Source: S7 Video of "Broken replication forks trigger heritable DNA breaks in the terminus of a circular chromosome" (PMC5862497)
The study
The authors use genome sequencing and live microscopy of marked DNA loci to study how the terminus region of the Escherichia coli chromosome is maintained in mutants affected in DNA double-strand break repair. recB mutants lack functional RecBCD, the enzyme that processes double-stranded DNA ends for repair.

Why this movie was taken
It shows recB cells whose normally circular chromosome has been made linear, cut near the dif site in the terminus by the phage N15 tos/TelN system. A parS-pMT1 site inserted at yddW, about 19 kb from one chromosome end, is bound by constitutively expressed yGFP-ParB, so each visible copy of this locus appears as a bright green focus; the rest of the cell has diffuse green signal. The magenta is not explained; it is probably the transmitted-light image. Single panel; cells grow on an M9 glucose agarose pad at 30°C. Time-lapse pictures were taken every 10 min; the printed number is the frame number (1 to 30), not a time. Scale bar 2 µm.

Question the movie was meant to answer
How does the marked locus behave as the cells grow and divide, and how do the cells and their descendants fare over successive generations?

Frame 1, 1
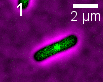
This recB mutant *E. coli* cell carries its chromosome as a linear molecule: TelN has cut it at tos near dif and sealed each end as a covalently closed hairpin. Replication still starts at oriC, midway along the molecule, and the two forks run outward to the hairpins, where TelN must resolve the copied ends. The yddW locus, about 19 kb from one end, should therefore be among the last regions copied. In E. coli with circular chromosomes, the terminus moves to midcell late in the cycle and stays there until division, when MatP and FtsK help organise and separate the sisters. Without RecBCD, a broken double-stranded end cannot be repaired and is open to degradation, so lasting loss of the ParB focus in a lineage would suggest loss of yddW. The movie asks whether linearising the terminus lets recB cells keep and pass on this locus.

At the start, the cell holds yddW as a single compact yGFP-ParB focus at midcell, with unbound ParB filling the cytoplasm. The cell is about 4 µm long and at most faintly waisted, so it is probably well into its cycle. One focus could be one copy or two unseparated sisters; its midcell position shows that the locus is present and placed like a normal late-cycle terminus.

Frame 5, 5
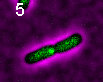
The cell copies yddW and then begins to divide. By clock 2 the single midcell focus has become two touching yGFP-ParB foci, one weaker, which the authors mark with arrows. This suggests that the replication fork had passed yddW and the sister copies were starting to part; separation of sisters that were already copied would look the same.

ParB signal is weak at clock 3, with no clear focus at clock 4, but a bright focus is back at clock 5. The locus was therefore not lost from the cell, and it had probably moved out of the focal plane.

Over these 40 min the cell lengthens from about 3.7 to 4.8 µm, and the division machinery cuts a clear midcell constriction, faint at clock 4. The bright focus lies in one half, beside the forming septum, where new poles will form. The other half shows only diffuse, patchy signal. Given the earlier dropout, its sister copy may simply be out of focus, so one frame cannot show loss.

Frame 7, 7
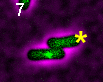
The cell completes division within 10 min, and its two daughters inherit yddW unequally. By clock 6 the septum has closed and the new poles have slipped past each other, as they do when daughters elongate while still touching on the pad.

One daughter keeps a bright ParB focus. Within the same 10 min its yddW moves from beside the septum to near midcell, elongated at clock 6 and larger and brighter at clock 7. That could be two unseparated copies, but saturation and focus make copy number uncertain.

Its sister shows only diffuse ParB at clocks 5, 6 and 7, and the authors mark it with an asterisk, presumably because the locus is missing. Three frames make a brief focus dropout less likely. Either a break led to degradation of its chromosome end, or both copies stayed with the other daughter; these frames cannot tell which. Both daughters still lengthen slightly, so the focus-less cell has not yet visibly stopped growing.

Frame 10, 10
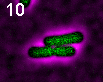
Both daughters keep growing, and the one that inherited yddW starts a new division. It lengthens by about a quarter in 30 min and pinches in near midcell, faintly at clock 9 and more clearly at clock 10, so its division machinery is probably already remodelling the wall there. Its yddW focus stays near midcell, compact at clock 8 and smaller at clock 9, when it lies at the new waist, where the terminus normally waits for division. No pair of separated foci appears.

At clock 10 this focus is gone, leaving only slightly brighter patches near the waist. The locus may have left the focal plane, as probably happened at clock 4, or its DNA may have been lost; one frame cannot decide. Diffuse ParB looks brighter in both cells, so this is not evidence of ParB released from a lost site.

The sister still shows no focus at any time, which strengthens the case for lasting loss. It nevertheless lengthens by roughly a fifth, so lacking a detectable yddW does not promptly stop growth.

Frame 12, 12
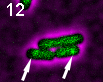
The daughter that inherited yddW now has it in both halves as its division nears completion. The midcell waist deepens sharply by clock 11 and the halves bend at the septum, with a bright ParB focus in one half and a much weaker one in the other, both marked by arrows. The focus missing at clock 10 was therefore a lapse in detection, not loss of the locus. The fork had probably copied yddW by then and TelN resolved the new hairpin ends, letting the sisters part. The weaker focus barely exceeds the diffuse ParB patches, so that copy is less certain.

By clock 12 both foci lie farther from the septum, toward the outer poles. Clearing the closing septum should protect this DNA from being trapped, though what moves it is not visible.

The asterisked sister still lacks a focus. It lengthens by about 15% but shows no clear constriction, so its division lags; damage to its chromosome is one possible cause.

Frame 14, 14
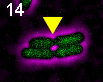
The sister that lacks a detectable yddW now divides too, so its missing locus has delayed division at most, not blocked it. Its midcell waist first appears at clock 13 and is deep by clock 14, where the authors' arrowhead points to it. The division machinery therefore assembled about 30 to 40 min later than in its sister, but then constricted just as quickly, while the cell grew by roughly a fifth. Neither half shows a ParB focus, so both daughters will probably inherit a chromosome without yddW. If that chromosome has an open end, RecBCD is not there to repair it, and whether the daughters remain viable is still open.

In the other lineage, yddW lies close to the outer pole of one half at clock 13, with a fainter signal toward the opposite pole. Neither is a distinct focus at clock 14. ParB signal dims in every cell, including the neighbour, so a detection lapse is likelier than simultaneous loss. Both halves keep elongating, and their septum looks nearly or fully closed.

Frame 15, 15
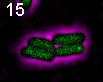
Both divisions are now complete, or very nearly so, leaving four cells from the original one. The halves of each pair have slipped sideways at their septa, the left pair shifting one way and the right pair the other. Halves still joined by rigid wall would hardly shear like this, so the new poles have probably been separated and the cells are pushing past each other as they elongate. The focus-less cell therefore went from a deep waist to apparent separation within about 10 min.

In the yddW lineage, a small ParB focus reappears near the outer pole of the right-hand daughter, close to where one of the signals lay at clock 13. This supports a detection lapse at clock 14 rather than loss. Its left-hand sister has only scattered bright patches, so whether it kept yddW is unresolved.

Neither daughter of the asterisked cell shows a focus, consistent with heritable absence of the locus.

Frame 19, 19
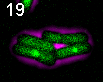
Both daughters in the yddW lineage have the locus, and both carry it to midcell as they grow. The left-hand sister, unresolved at clock 15, shows a broad ParB signal near its outer pole at clock 16, then near midcell from clock 17, diffuse at clock 18 and bright and large at clock 19. In the right-hand sister the focus stays near the outer pole through clock 18, then lies at midcell by clock 19. This division therefore passed yddW to both cells.

In circular chromosomes the terminus usually travels to midcell from the new pole. Here it comes from the old-pole side, perhaps because the cut terminus is less constrained. The large left focus could be two unseparated copies.

The asterisked cell's two daughters still show no focus, yet both lengthen by roughly a third or more, about as fast as their cousins. One has a persistent dim gap in ParB near midcell and a slight dent, perhaps an early constriction. Heritable loss of yddW has not stopped their growth.

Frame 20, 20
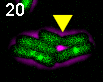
The focus-less lineage starts another round of division: one daughter of the asterisked cell now has a distinct midcell waist, marked by the authors' arrowhead. The slight dent and dim ParB gap noted at clock 19 were therefore probably early constriction, with the division machinery now drawing the envelope inward. This comes only about 50 to 60 min after the cell's own birth, and its waist is clearer than any in its yddW-bearing cousins, so the delay seen in its mother is not obviously inherited. No ParB focus appears at the waist or in either half. Its sister also lacks a focus and has no clear waist.

In the left-hand yddW cell, the large focus resolves into two ParB signals, a weaker one near midcell and a brighter one displaced toward the new pole. This supports the idea that it held two unseparated copies, now starting to part, although one frame leaves the weaker copy uncertain. Its right-hand sister keeps one focus near midcell.

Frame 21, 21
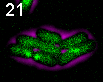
The left-hand yddW cell has now copied the locus and placed a copy on each side of its division plane. The two ParB signals seen at clock 20 are now distinct foci of similar brightness, flanking a new midcell waist. This settles the weaker copy left uncertain then, and implies that the fork passed yddW and the sisters separated before the septum closed. TelN has probably resolved the copied hairpin ends, since a joined end would keep the sisters linked.

In the focus-less lineage, the dividing cell's waist deepens sharply within 10 min, with gaps now on both sides and the halves bending at the septum. Its division machinery thus constricts at a normal pace without a detectable yddW, though complete separation is not yet clear. Its sister still shows neither focus nor clear waist.

The right-hand yddW cell keeps its locus near midcell, but the signal is dimmer and stretched along the cell. Copies beginning to part or defocus could explain that.

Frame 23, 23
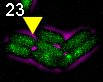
The second focus-less granddaughter now divides too, so neither branch of the lineage lacking yddW has been arrested. This cell had no clear waist at clock 21. By clock 23 it is pinched near midcell from both sides, at the authors' arrowhead, about 20 to 30 min after its sister. No ParB focus appears in either half. The gap beside its sister's septum widens as those halves angle apart, so that division is probably complete.

In the left-hand yddW cell, the two copies move away from the septum into the bodies of the daughters, mostly within the first 10 min, and the halves now look separated. Both signals fade by clock 23, probably from focus, since ParB dims generally.

The right-hand yddW cell now shows two distinct foci, one near midcell and one toward the new pole. This supports the idea that its stretched signal at clock 21 was copies beginning to part. Its septum is not yet evident.

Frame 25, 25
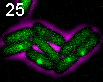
The second focus-less cell completes its division, so the lineage without yddW now numbers four cells, none with a ParB focus. By clock 24 its halves have stepped sideways at the septum, and by clock 25 the inner daughters of both focus-less divisions lie side by side with a gap between them, probably because growing cells push past one another once their new poles separate. Loss of the locus has thus been inherited through two further divisions without stopping growth.

Both left-hand yddW daughters show clear foci again, supporting a detection lapse at clock 23. In the outer daughter the focus lies near the old pole at clock 24 and nearer midcell at clock 25, repeating the old-pole-to-midcell route of the previous generation.

In the right-hand yddW cell, one focus is clear at clock 24 and two by clock 25, now farther apart and flanking a slight midcell dent. Its sister copies have probably separated across the forming division site.

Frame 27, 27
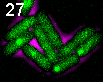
The right-hand yddW cell divides and gives one copy to each daughter, so this lineage now has four cells that all inherited the locus, against four without it. Its slight dent becomes a clear break between the halves by clock 27, and they step sideways, suggesting their new poles have separated. The copies settle asymmetrically: one moves from mid-half to the pole farthest from the septum, while the other stays beside the newly formed pole. The second position is where a circular terminus usually lies at birth, so linearisation does not impose one fixed route.

In the left-hand pair, the outer daughter's midcell focus broadens, then becomes large and bright, perhaps two unseparated copies. Its sister's focus weakens against the cytoplasm, from about four times the cell's typical ParB signal at clock 25 to twice at clock 27, but can still be seen, so the locus is present.

The four focus-less cells keep elongating without regaining a distinct focus. Growth probably presses the inner two together, closing the gap between them, and neither shows a clear waist yet. In the right-hand one, ParB has begun to thin at midcell, probably the first sign of constriction.

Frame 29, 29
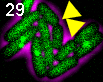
The lineage without yddW enters a third round of division: two of its four cells, one of the inner pair and one at the right, now pinch at the authors' arrowheads. In the right-hand cell, midcell ParB falls to under half of that on either side at clock 28 and to about a quarter at clock 29, so its septum is well advanced. The inner cell shows a dimmer midcell band at clock 28 and a waist in its outline at clock 29, where its halves bend and reopen a gap beside its neighbour. These waists come roughly 50 to 80 min after the cells' births, so damage inherited with the missing locus has not arrested them. No focus appears in any of the four, though long-term viability remains untested.

In the outer left yddW cell, the large focus resolves into two touching foci near midcell, supporting two copies beginning to part. Its sister's focus is faintest at clock 28 and clear again at clock 29, so that weakening was a dip in detection, not loss. In the right-hand pair, one cell's locus moves from the new pole to midcell within 10 min, the usual circular-terminus route. The other keeps a polar focus at clock 28 but shows none at clock 29; defocus or loss is unresolved.

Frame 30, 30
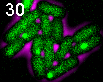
Three of the four cells without yddW are now dividing or divided. The inner cell that pinched first completes, or very nearly completes, its division: its far half swings to a steep angle, as happens when new poles come free and crowded cells push apart. Its inner neighbour also divides, with midcell ParB falling within 10 min from about three quarters to under half of that on either side. The right-hand cell's halves bend further at a nearly or fully closed septum. Only the outer left focus-less cell, about 3.5 µm long, shows no waist. None of these cells gains a distinct ParB focus.

Both left-hand yddW cells also begin to divide, with a new dark band across each midcell. In the outer one, the two touching foci have parted to opposite sides of it: one is bright and beside the septum, the other weaker and near the old pole. In the inner one, a focus lies in only one half, beside the septum, and the other half shows only diffuse ParB. A copy out of focus, two copies still together and a new loss all fit this one frame. The right-hand cell that lacked a focus at clock 29 shows a bright one at its pole again, so that was a detection lapse.

All four yddW-bearing cells therefore still have the locus. The only confirmed loss arose at the first division and passed to every descendant of that cell. No completed division in the sister lineage repeated it, but the inner left cell's division is unresolved.

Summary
In this recB mutant, TelN cuts the chromosome near dif and seals both ends as hairpins. Forks from oriC copy yddW late, and TelN must resolve the copied ends before the sisters can part. The founder cell held yddW at midcell (clock 1) and showed two touching ParB foci at clock 2. It had divided by clock 6, about 50 min in, giving one daughter with yddW and one without a detectable focus.

The yddW daughter placed foci in both halves at clocks 11–12. Its left-hand daughter placed copies on each side of the division plane by clock 21, and its right-hand daughter did so by clock 25. By clock 27 there were four yddW cells, all with a focus detected again later. Two of them were pinching at clock 30.

The focus-less daughter divided about 30 min after its sister (clocks 14–15), then its own daughters divided (clocks 20–25). Of the resulting four cells, two were pinching by clock 29 and three were dividing or divided by clock 30. None regained a focus.

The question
This movie answers the question partly. Behaviour and fate in this one family are fairly clear. The locus usually moves to midcell, duplicates and passes to both daughters (clocks 12, 21, 25). It was lost once, at the first division (clocks 5–7). Every descendant of that daughter lacked it. The sister that kept yddW did not repeat the loss in any completed division, although one of its descendants was dividing at clock 30 with a focus in only one half. Both lineages grew and divided throughout.

Both fates differ from what is usual with a circular chromosome. There, about three quarters of first losses recur, because the cell that keeps the focus makes a focus-less cell at each later division, while the focus-less cells generally do not divide [PMC5638614]. In the companion movie of recB cells with yddW on a circular chromosome, one lineage loses the focus at successive divisions, and its first focus-less cell stays undivided for about 300 min. The proposed reason for recurrence is an unrepaired fork that leaves a linear tail on the circular chromosome; the next round of replication extends the tail, and the septum cuts it again [PMC7326373]. Linearising the terminus could break that cycle. This family fits the idea but cannot prove it, since about a quarter of circular-chromosome losses do not recur either.

The cause of the first loss is not shown. Two foci had been seen before it, so a copied locus was lost from one daughter or both copies went to the other. A break with degradation and faulty segregation both fit, and brief focus dropouts limit single-frame judgements. With one founder and 290 min of recording, the movie cannot give loss frequency or long-term viability.

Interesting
1. Cells lacking yddW entered three rounds of division. In circular recB cells, focus-less cells stop because degradation removes hipAB, beside dif, leaving the stable HipA toxin without its short-lived antitoxin; without HipA they grow and divide for several generations [PMC5638614]. A linear cut may leave hipAB on the other, intact end, so that losing yddW does not release the toxin. The companion linear-chromosome movie with a marker at ydeV fits, since focus-less cells there did not divide. I am confident of continued division and moderately so of this reason. Markers on both ends, and deleting hipAB in the ydeV strain, would test it.

2. The focus-less daughter constricted 30–40 min after its sister, but its own daughters showed no obvious delay. Damage may have slowed division only briefly. Confidence is low, since this is one cell. An SOS reporter, an FtsZ marker and many sister pairs would test it; SOS induction may be weak because RecBCD normally loads RecA at double-stranded ends.

3. In some cells yddW reached midcell from the old-pole side, in another from the new pole, the usual start for a circular terminus [PMC10657355]. In that work migration to midcell did not need MatP's link to the divisome, so cutting the terminus may change where yddW starts more than how it is drawn to midcell. I am moderately confident of the positions, given the dropouts, but the mechanism is a guess. Tracking yddW in linear and circular recB⁺ cells, with and without matP, would test it.

